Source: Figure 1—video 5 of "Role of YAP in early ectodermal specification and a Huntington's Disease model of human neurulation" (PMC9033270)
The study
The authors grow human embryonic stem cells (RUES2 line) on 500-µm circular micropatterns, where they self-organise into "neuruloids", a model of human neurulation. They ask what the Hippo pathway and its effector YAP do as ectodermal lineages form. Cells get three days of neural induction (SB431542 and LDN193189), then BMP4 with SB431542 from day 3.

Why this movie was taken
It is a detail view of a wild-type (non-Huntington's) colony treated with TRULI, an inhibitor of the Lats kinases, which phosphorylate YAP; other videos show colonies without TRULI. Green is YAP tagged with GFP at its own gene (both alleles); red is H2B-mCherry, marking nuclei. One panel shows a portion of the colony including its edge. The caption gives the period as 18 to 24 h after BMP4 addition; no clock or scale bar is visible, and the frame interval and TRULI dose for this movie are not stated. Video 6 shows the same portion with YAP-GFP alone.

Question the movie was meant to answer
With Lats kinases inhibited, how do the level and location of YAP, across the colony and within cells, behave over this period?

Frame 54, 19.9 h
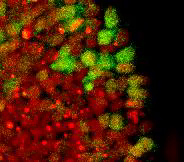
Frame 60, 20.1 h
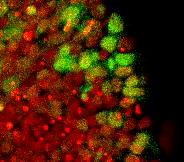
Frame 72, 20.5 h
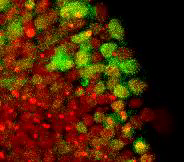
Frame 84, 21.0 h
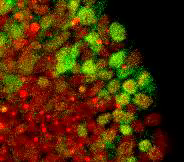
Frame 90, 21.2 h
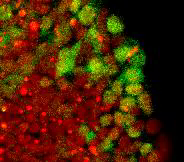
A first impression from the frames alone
YAP-GFP may be retained on mitotic chromosomes under Lats inhibition. Frames: in several plates of YAP-positive cells, most clearly the sharp bar at 24.0 h and the brief plate at about 21.8 h, YAP-GFP over the H2B bar looks at least as strong as in the YAP-filled cytoplasm beside it. Plates in YAP-poor cells (19.2 h; beside the uppermost edge cell at 21.8-21.9 h) are equally H2B-bright but show almost no YAP signal, which argues against simple mCherry bleed-through. Known: the notes cite YAP exclusion from mitotic chromosomes in other human cells. The notes attributed signal over the bar to cytoplasm above and below, but that alone should not make the bar brighter than its flanks. Inference: some hypophosphorylated YAP may stay on chromatin through mitosis. Blending of colour information by video compression, or an overlying cell, is the main rival explanation.

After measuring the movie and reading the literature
YAP glow over dividing chromosomes: probably optical
In one drug-treated colony of a human neurulation model, none of six YAP-filled chromosome bars (about five cells) was dimmer in YAP than the mean of its two sides, but none stood out from ordinary non-dividing cells either and similar bars occur without the drug, so these movies do not show that YAP stays on chromosomes.

The tests that could settle this are missing: no z-stacks, no free-GFP volume reference, no crosstalk control, and no bright YAP-positive plates in untreated wild type. The claim that survives is small. In one TRULI-treated colony, 0 of 6 YAP-positive chromosome bars (about five cells) show a mean YAP-GFP dip.

Most nuclear proteins spread through the cell at division, and YAP has been reported to avoid condensed chromosomes. The first reader thought that Lats inhibition might keep it there. The GFP-only movie is the same field in register, so colour mixing in the merge is not the cause. In it, 6 of 6 bars are 17-50% brighter than their mean flanks. Only 4 of 6 beat their brighter flank, and the two largest ratios belong to what is probably one cell in anaphase or telophase.

The matched test went against a special signal. Compared with interphase nuclei of similar surrounding YAP, 0 of 6 bars exceed the 95th percentile for excess or for a bar-shaped residual. It is not wholly negative: 5 of 6 residuals lie at or above the 79th percentile, and interphase nuclei hold YAP themselves, so resembling them does not prove a shape effect. The same statistic finds dips in 5% of interphase nuclei, but the dip that exclusion should give here is uncalibrated.

The argument from dark plates is weak: 3 of 4 YAP-poor TRULI bars have positive excess. Crosstalk alone is also unproved, since some very dark bars show none, and residuals are larger in YAP-rich bars.

The drug link is not supported. In the HD colony without TRULI, 6 of 6 automatically picked bars have positive excess, two with intervals touching or crossing zero, and 2 of 6 residuals pass the 95th percentile. Those bars were not individually verified, and HD colonies have somewhat reduced YAP phosphorylation themselves.

The nearest paper opened reports marked exclusion of endogenous YAP-GFP in MCF10A. All that is left as new is an unresolved dip in a different human cell type; live ES-cell work shows that many other factors do stay on mitotic chromosomes. The source paper counts mitoses; its text and the opened figures of YAP location do not treat YAP on chromosomes.

Seen: no mean dip, 0 of 6. Untested: binding, mechanism, drug dependence. I judge cell shape, blur and possible crosstalk most likely (62%), real incomplete exclusion or association 22%, and a Lats-specific effect 5%.

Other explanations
1) Real incomplete exclusion or weak association of YAP with mitotic chromosomes, not drug-specific, about 22%. For: 0 of 6 dips; residual lean; HD bars 2 of 6 above the 95th percentile. Against: 0 of 6 TRULI bars above it; tie to YAP level weak (Spearman excess 0.53, p=0.025; residual 0.45, p=0.06, n=18). Missing: volume and crosstalk controls.
2) Retention caused by Lats inhibition, about 5%. Against: HD bars without TRULI are similar or stronger. HD is an imperfect control, since its pYAP is also somewhat reduced (p/tYAP 0.85 vs 0.96 WT and 0.53 TRULI). Missing: bright untreated WT plates.
3) Overlying or neighbouring YAP-positive cells, about 10%; plausible for f55 and f91, where one flank matches the bar. Not separable without z.
4) Merge or video colour blending, about 1%: video 6 shows the same.
The f61 pair, probably anaphase/telophase, has the largest ratios; without it 4 metaphase-like bars remain at 1.17-1.25.

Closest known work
PMC7486942 (opened, passages) is nearest: endogenous YAP-GFP in MCF10A, from the laboratory that donated the tagging plasmid; YAP is 'excluded from condensed chromosomes' and shows 'marked exclusion'. Same type of tag; different cells, better single-cell imaging, no Lats inhibitor; opposite result. PMC5156526 (opened, passages): many transcription factors remain on mitotic chromosomes in live mouse ES cells; no YAP passage surfaced. PMC6353955 (opened, passages): only TEAD1 motif methods. PMC7431861 (searched): no YAP/TEAD/Hippo passage returned. Left as possibly new: only that no dip was resolved over 6 bars in one human ectodermal colony.

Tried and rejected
2-D template fit with dome, shifts and rotations: bar coefficients +11 to +72 (YAP-positive) and -0.5 to +30 (YAP-poor); in no case was the best-fitting position the bar, which goes against a clean bar-shaped signal. First null at green-picked blobs (median +31, n=420) is biased upward and was superseded by the red-picked, flank-matched test (an earlier attempt, a check, returned no output). Red-spot crosstalk survey mixes debris, nuclei and plates. Plates could not be followed: distinct images are about 12 min apart.

